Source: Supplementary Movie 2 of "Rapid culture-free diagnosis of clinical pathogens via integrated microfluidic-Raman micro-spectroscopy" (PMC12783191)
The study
The authors build a microfluidic device that removes salts from a liquid sample and then passes it over microelectrodes carrying an AC voltage, intended to act on microbes by dielectrophoresis. Collected microbes are then identified by single-cell Raman spectroscopy.

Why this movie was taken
It is part of the testing of the electrode chip with a model strain. E. coli (MG1655) expressing the red fluorescent protein RFP, at about 2000 CFU/ml, are pumped over the interdigitated (IDT) electrode array, whose electrodes are 20 µm wide. RFP fluorescence (grey scale, bacteria bright) is filmed in a single field; the vertical stripes are the array, but which shade is electrode is not stated. The AC voltage (40 V) is switched on at 5 s and off at 185 s. The flow rate is printed as 200 mL/min, probably meant as 200 µl/min. The clock runs from 1 to 190 s, about one frame per second. No scale bar; flow direction is not stated.

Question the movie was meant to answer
How do the bacteria behave at the electrode array when the voltage is off and when it is on?

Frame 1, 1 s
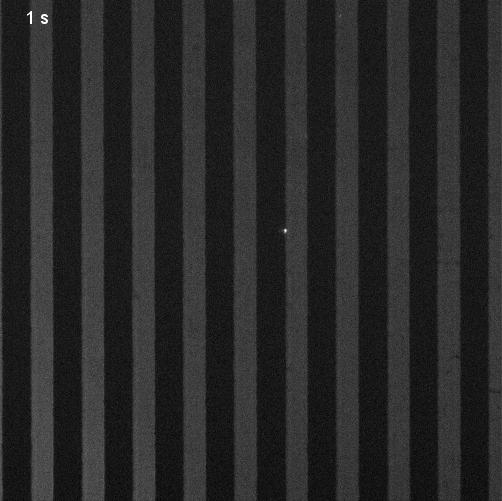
The system is a dilute suspension of E. coli MG1655 carried over an electrode array, each cell made visible by the RFP in its cytoplasm. A living bacterium is an ion-rich, conductive cytoplasm enclosed by a thin insulating membrane and a charged wall, so an AC field polarizes it. Where the field is uneven, the induced dipole feels a net force. In other dielectrophoresis work, cells more polarizable than their medium, as is usual in low-salt fluid at suitable frequencies, are drawn to the strongest field, typically at electrode edges. This is presumably why the device desalts samples first. The experiment asks whether that force can beat the drag of the flow and hold cells, and whether they leave once it stops.

At 1 s the voltage is off, so drag, settling and surface adhesion should govern the cells. Only one clear RFP-bright cell, or perhaps a tight pair, lies in view, at the border between two stripes. Such scarcity fits about two cells per microlitre, although fast-moving cells could blur below detection. Its compact, unstreaked image suggests that it is slow or already stuck, but one frame cannot settle this. Its place at a border cannot be dielectrophoretic capture within this run, making it a useful pre-voltage control.

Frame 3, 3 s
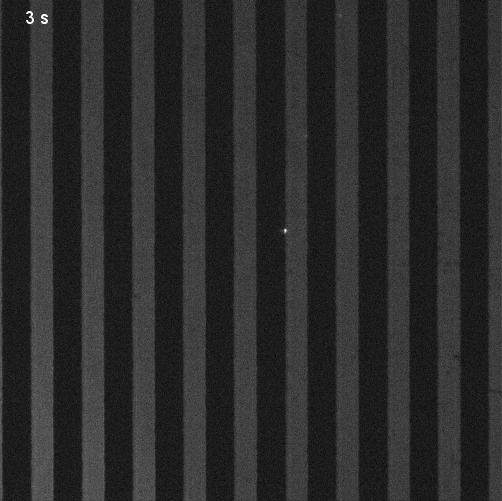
With the voltage still off, the array is not collecting bacteria: no new RFP-bright cell comes to rest in these two seconds. The one bright cell settles the question left open at 1 s: it is anchored rather than slow, because it keeps its place at the stripe border to within roughly a micrometre (scaled to the 20 µm electrodes). A free cell should be carried much farther by the flow, and MG1655 can also swim when its flagella are active. The cell is therefore probably stuck by its surface structures or charge, or wedged at the electrode step, although a fluorescent particle cannot be excluded.

No passing cell is visible, so these frames do not themselves show the flow. Suspended bacteria may be absent, too blurred by speed or out of focus. This anchored cell should not be counted as captured after 5 s.

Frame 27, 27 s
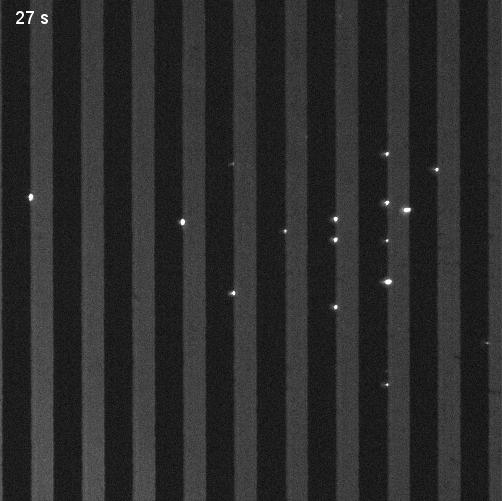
Once the voltage comes on at 5 s, the array begins holding bacteria. Two new RFP-bright cells are parked by 7 s, and about fifteen spots have joined the anchored one by 27 s. No occupied site clearly empties, so the holding force exceeds drag for these cells. They arrive singly or in small groups at scattered sites, suggesting that capture is limited by delivery of this dilute suspension. The onset and edge positions fit positive dielectrophoresis: the polarized cells are pulled to strong-field edges.

Nearly all sit on the same side of the lighter stripes; one lies near the opposite edge. A symmetric electrode pair should attract at both edges, so flow across the stripes probably biases where cells stop. The anchored cell shares that favoured side and may be left from an earlier trapping run.

Several captured cells dim without moving. Photobleaching is likely, though refocusing or RFP leakage through field-damaged membranes is possible. The brightest body, stopped at 18 s, loses more than a third of its signal in two seconds and shrinks from one side, so part of a small cluster may have been swept on. Other larger spots may be dividing cells or small clusters.

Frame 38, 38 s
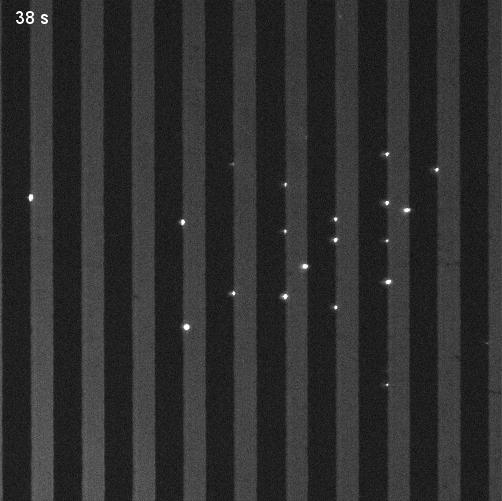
The array keeps adding bacteria one at a time and loses none of the clearly visible ones: four RFP-bright cells or small clusters join between 27 and 38 s, two by 31 s, one by 33 s and one by 38 s. Each is at rest when first seen and stays there, so trapping is quick and the hold outlasts drag. Arrivals are slower than before, but numbers this small could be chance in so dilute a suspension, and most of the edge length remains empty.

Two newcomers sit on the favoured edge. The two brightest rest a few micrometres inside a lighter stripe, one near its opposite side, so the side bias is real but not absolute. Being larger or paired might change where field and drag balance.

These bright arrivals dim within seconds while still in place, each after its own arrival. That argues against a shared focus drift and fits photobleaching under continuous illumination, though RFP leakage through field-damaged membranes would follow the same timing.

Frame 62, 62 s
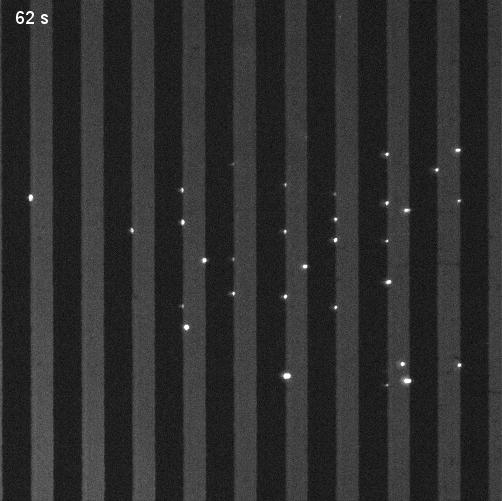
The array is still accumulating bacteria: twelve RFP-bright cells or small clusters come to rest between 38 and 54 s, then none by 62 s. Most of the edge length is still empty, so this lull probably reflects patchy delivery by a dilute suspension rather than saturated traps. Every clearly visible captive keeps its place, so the hold continues to outlast drag.

About half of the newcomers settle at or near the edge that was rarely used before. This weakens the earlier idea that flow strongly biases the stopping side, and fits better with strong field, and thus positive dielectrophoresis, at both edges.

Several larger captives are elongated across the stripes, whereas the cell anchored before the voltage lies along them. In other work, AC fields turn rod-shaped bacteria parallel to field lines, which here should run between neighbouring electrodes. Field alignment is therefore likely, though pairs or dividing cells could contribute to the elongated shapes. New bright captives again dim in place.

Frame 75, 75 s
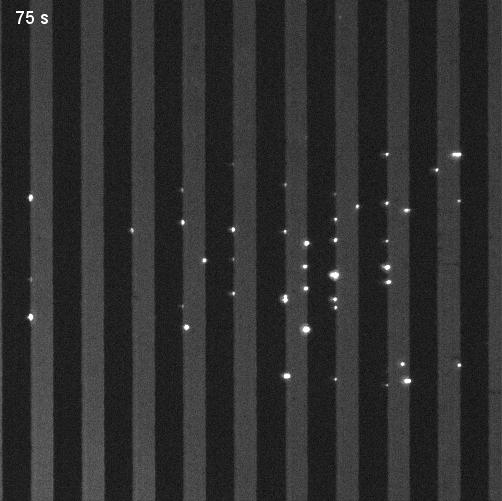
The array resumes collecting bacteria after the lull, with about thirteen arrivals between 62 and 75 s, roughly half of them in the last two seconds. That burst supports patchy delivery over saturated traps. Newcomers stop at both edges, as positive dielectrophoresis predicts, and no clearly visible captive is seen washing away.

Some bacteria now settle against ones already held. By 66 s a captive on the far stripe edge becomes a brighter body stretched across the stripe, its centre about 4 µm farther along that edge. A newcomer probably joined and shifted it, although replacement by a larger cluster is possible. If it was shifted, the trap may hold more weakly along the edge than across it. In other work, polarized cells attract end to end along field lines ("pearl chaining"), which would suit this orientation. By 75 s another captive has a partner alongside it on the edge, so local crowding can also pair cells.

The bright arrivals of 69 s again dim in place.

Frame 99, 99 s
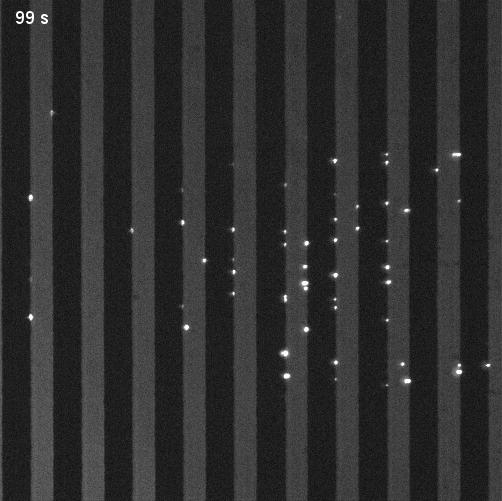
The array goes on capturing bacteria without visibly losing any: about twelve RFP-bright cells or small clusters arrive between 75 and 99 s, five by 83 s, none by 87 s and four by 91 s. That stop-start rhythm again suggests uneven delivery rather than filled traps. Ten of the twelve settle in the half of the field that was already most crowded, so bacteria may be supplied unevenly, or that half may lie upstream; these frames cannot decide.

Eight stop on the originally favoured edge and four on the opposite one. Both edges trap, but the side bias I discounted at 62 s persists.

Three newcomers settle about 4–7 µm from a captive along the same edge, without visibly displacing it. This supports crowding along a shared high-field line rather than end-to-end chaining. In theory, parallel dipoles side by side repel, which could help keep them apart.

The cluster that arrived by 83 s dims in place, while several older captives stay bright, so RFP loss is uneven between cells or clusters.

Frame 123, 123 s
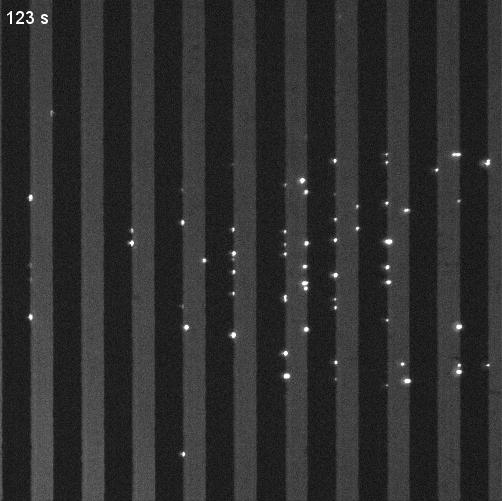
The array keeps capturing bacteria at an unchanged pace: about eleven RFP-bright cells or clusters arrive between 99 and 123 s, against twelve in the previous 24 s. No clearly visible captive leaves. The traps are therefore not filling up, and delivery probably still sets the rate, with four arrivals clustered by 115 s. Eight stop on the favoured edge, so that bias persists, but five land in the less crowded half, weakening my suggestion that supply is concentrated in the other.

Bacteria also now join occupied sites. By 115 s a faint captive becomes a much brighter body stretched across the edge. Another, trapped by 103 s, dims and then brightens again by 119 s; bleached RFP would not recover like this, so a second cell probably arrived. Unlike the side-by-side neighbours at 99 s, these sites suit end-to-end attraction along field lines, though capture at the same field maximum or replacement could look alike.

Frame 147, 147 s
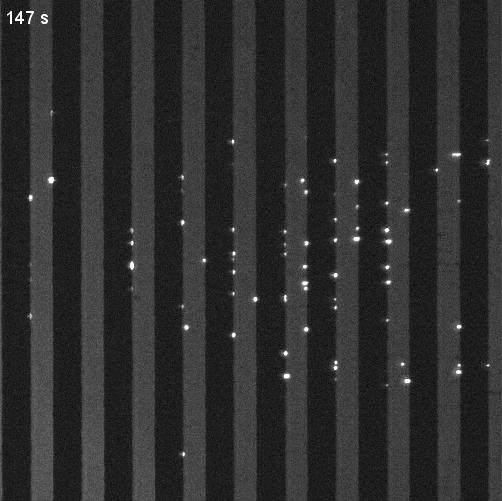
The array goes on capturing bacteria at the same pace, with about eleven new RFP-bright cells or clusters between 123 and 147 s. The unchanged rate, with more than sixty captives already held, again argues against trap saturation. Seven settle on the favoured edge and four on the opposite one. They are spread across both halves of the field, further weakening the idea of a one-sided supply.

Two bodies test the hold. At 135 s a bright cell lies on a far stripe edge while a dim spot shows at nearly the same level on the favoured edge of that stripe. By 136 s the far cell is gone and the near spot, now brighter, stays. One cell probably crossed the stripe within that exposure and was recaught, although a separate arrival is possible. At the margin of the sparser half, a large body is held on a far edge from 136 to 138 s and is gone by 139 s.

One long-bright captive loses about 40% of its RFP signal between 135 and 136 s and then stays steady. The lost part lay roughly 2 µm along the edge from the remnant, so one cell of a touching pair probably left or burst; gradual photobleaching cannot do this. A captive first seen at 143 s is brighter one second later, perhaps because it arrived partway through an exposure.

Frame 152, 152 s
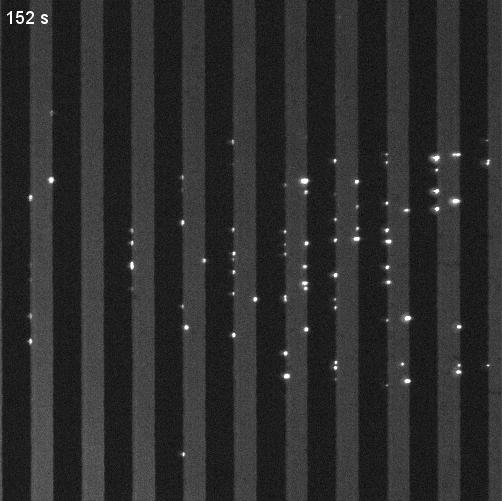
The array takes a burst of bacteria: seven RFP-bright cells or clusters arrive in 5 s, one at 149 s, one at 150 s, three at 151 s and two at 152 s, against about eleven in the previous 24 s. Capture this fast with so many sites filled again shows that delivery, not trap space, sets the rate. Four settle within roughly 45 µm along a single stripe, so they may have travelled together, perhaps as a loose clump that broke up near the electrodes. Four of the seven choose the favoured edge and three the other.

Two newcomers land on occupied sites. By 150 s a faint far-edge captive is replaced or masked by a much brighter body, and by 151 s another captive becomes a larger body stretched across the stripe, its centre about 2 µm nearer the edge. Joining along the field line, as in pearl chaining, would explain both, although a shared field maximum would too.

No clearly visible captive washes away. All captives dim together by about a tenth at 148 s, which points to illumination or focus rather than RFP loss.

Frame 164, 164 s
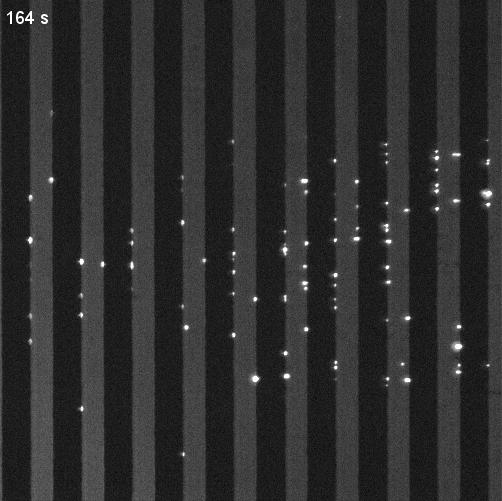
The array is capturing faster than before: about seventeen RFP-bright cells or clusters arrive in 12 s, including several large bodies between 161 and 164 s. A previously empty stripe now holds five, showing that trap space was still available. No settled captive is clearly lost.

Another cell tests the hold. It sits on a far edge at 158 s and is gone by 159 s, when a dimmer cell appears at the same level on the favoured edge, across the lighter stripe. Escape plus a separate arrival is possible, but this repeats the 135 s event, so moving across now seems the likelier reading of both. Flow probably drags weakly held cells off the far edge until the next field maximum stops them. That would make the favoured edge the downstream one and explain its bias, with about fourteen of these arrivals settling there. It would also put the more crowded half upstream, though the flow itself is still not visible.

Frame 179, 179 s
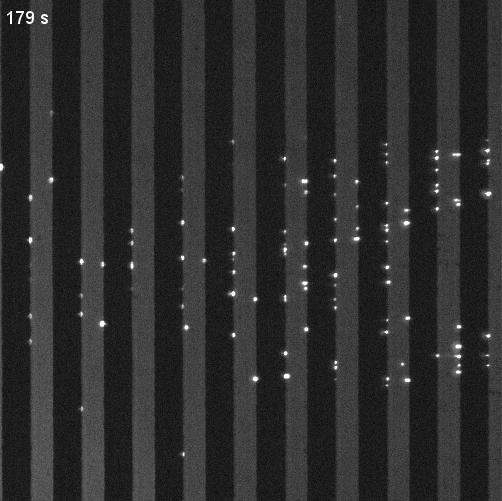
The array is still trapping bacteria, but settled captives now lose their hold. A cell trapped at 164 s on a favoured edge, just beside a large cluster, is gone by 173 s, while one appears at the same level on the next edge over, across a darker stripe. Probably the same cell was dragged off and recaptured. This third apparent hop runs the same way as those at 135 and 158 s, strengthening the idea that flow crosses the stripes from the crowded half. It also shows that favoured edges can leak.

A second leak comes at 170 s. The captive that a newcomer joined at 115 s loses nearly two-thirds of its signal within one second, from the end lying inside the lighter stripe, and returns to the position and brightness of the original dim cell. The newcomer therefore probably left while its partner stayed. The large cluster, by contrast, dims smoothly from its arrival, as bleaching would produce.

About thirteen other cells or clusters arrive, nine on favoured edges. By 179 s, three dim spots line up at one level on consecutive edges: perhaps cells sharing a streamline, or one cell pausing at each edge during an exposure.

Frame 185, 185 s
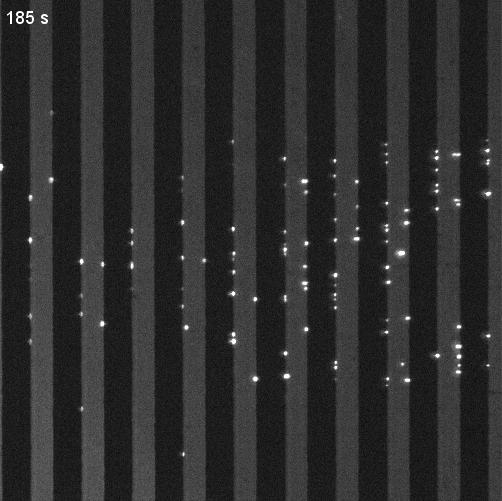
The array is still capturing and holding bacteria as the voltage reaches its scheduled switch-off. A large body, probably several cells, stops a few micrometres inside a lighter stripe by 180 s. A bright cell or pair settles about 5 µm along a favoured edge from an older captive by 181 s, and a dim cell joins another favoured edge by 182 s. Nothing new arrives after that, too short a lull to mean saturation.

The three dim spots at 179 s now make more sense. By 180 s the one nearest the crowded side is gone while the other two have brightened, and both then stay held. One cell alone cannot explain this; probably two cells, or a clump that split, were caught mid-exposure hopping from edge to edge. The direction again matches flow from the crowded half.

No settled captive has clearly left at 185 s, so the field may still be on in this exposure; release remains untested.

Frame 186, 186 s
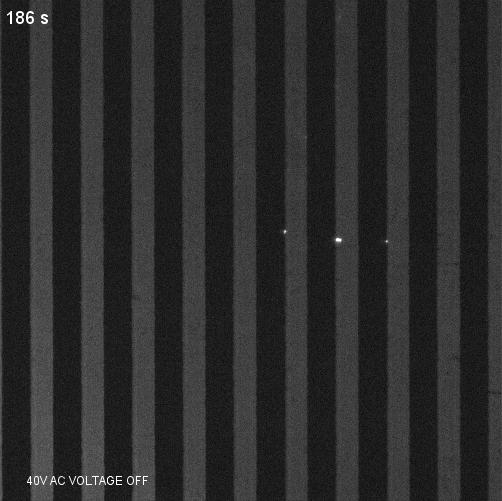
Switching off the field frees almost every captive within one second: of roughly a hundred RFP-bright cells and clusters held at 185 s, only three bright sites remain. The hold was therefore electrical and reversible. Without the field the induced dipoles and their edge force vanish almost at once, leaving drag to sweep the cells off. Settling or tight adhesion would not have let go so uniformly. No streaks show, so the released cells are probably too fast, or too far out of focus, to see.

All three survivors sit at or beside occupied favoured-edge sites. One matches the cell anchored before the voltage, to within about a micrometre, and keeps its brightness, so it is probably that cell. Another is the dim captive first seen at 7 s, which may have stuck to the surface. The middle site is now much brighter, its centre about 2–3 µm farther into the lighter stripe, and the bright captive held at the same level on the far edge is gone. The middle site is about as bright as that captive alone, not the two combined, so the bright body probably drifted across and snagged there, perhaps displacing the dim cell. This again matches flow from the crowded half.

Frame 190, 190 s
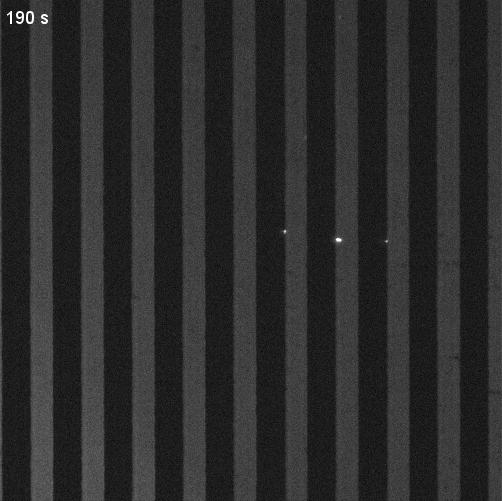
With the field gone, the array is back to its pre-voltage state: nothing is collected, and flow, though not visible itself, presumably carries the bacteria past. The released cells do not return, and no new RFP-bright cell stops between 186 and 190 s. Lulls this long also occurred with the voltage on, so the missing arrivals alone prove little, but together with the mass release they fit capture that depends on the field.

The three remaining bright sites keep their places for all four seconds, so something other than dielectrophoresis now holds them. For the two that gathered cells under voltage, short-range adhesion is likely, through fimbriae or other surface structures pressed against the chip while the field held the cells there, though wedging or fluorescent debris is possible. The brightest, probably a cluster, neither breaks up nor clearly dims. Two very faint specks also persist, but both were there before the voltage came on, so they are chip marks or debris rather than captives. Release is therefore nearly complete, but whether the released bacteria are alive cannot be judged here.

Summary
The system is a dilute flow of RFP-expressing E. coli over an electrode array. The AC field probably polarizes each conductive, membrane-bound cell, so that uneven field near stripe edges pulls it in against drag. Before the voltage, only one anchored cell was visible. After switch-on at 5 s, new cells were held by 7 s, and bright sites rose to about 30 by 62 s, just over 60 by 123 s and roughly 100 by 179–185 s. Arrivals were patchy and did not slow as sites filled, so delivery, rather than trap space, probably set the rate. Both edges of the lighter stripes trapped cells, but one was favoured, and a few cells apparently hopped to the next edge. Some sites gained further cells and a few lost one. By 186 s, one second after switch-off, all but three bright sites had emptied, and none refilled by 190 s. The hold was therefore electrical and largely reversible.

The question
The movie answers the question clearly for this field of view. With the voltage off, the array does not collect bacteria (1–3 s and 186–190 s). With it on, cells stop at or near stripe edges and accumulate (7–185 s), and nearly all leave once it is off (185 versus 186 s). Some points are answered only partly. Bacteria in transit are never clearly seen, so capture efficiency is unknown. Edge capture fits positive dielectrophoresis, which in other work draws E. coli to strong-field electrode edges in low-conductivity fluid (PMC7911595), but electrode identity and field frequency are not given, and electrically driven flow could help bring cells in. Pre-voltage observation lasted only seconds, and viability was not tested.

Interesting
First, captives occupy mainly a central band of the stripes, roughly 160–200 µm wide at 179 s, and favour one edge. With the apparent hops at 135, 158 and 173 s, this suggests a narrow stream crossing the stripes, with cells rolling from trap to trap. The study's K. aerogenes recording shows a similar band and the same favoured edge, which points to the chip and its flow. It also shows captives chained across the lighter stripes, so those may be the gaps. Confidence is moderate. Fast imaging with tracer beads and reversed flow would test it.

Second, RFP loss differs between cells: most dim gradually in place, typically by about 40% in a minute, while two sites fade within one second (136 and 170 s). Bleaching probably explains the former. In both abrupt fades the signal vanished from one end of the site, and at 170 s it returned to the level before a newcomer joined, so loss of one cell from a pair is likelier than leakage. Confidence is moderate for the 170 s event and low for membrane damage anywhere. A membrane-impermeant dye, voltage steps and light-only controls would separate these.

Third, three sites outlast the field. One matches the cell anchored before switch-on; the others, occupied since 7 and 18 s, suggest that captured cells can become adherent. Other cells held as long washed away, so contact time alone is not enough, and no captive outlasts the field in the study's 20 V E. coli recording. Confidence is moderate that something non-electrical holds them, low that it is fimbriae. Comparing fimbriae-deficient mutants, coated surfaces and longer holding times would test this.

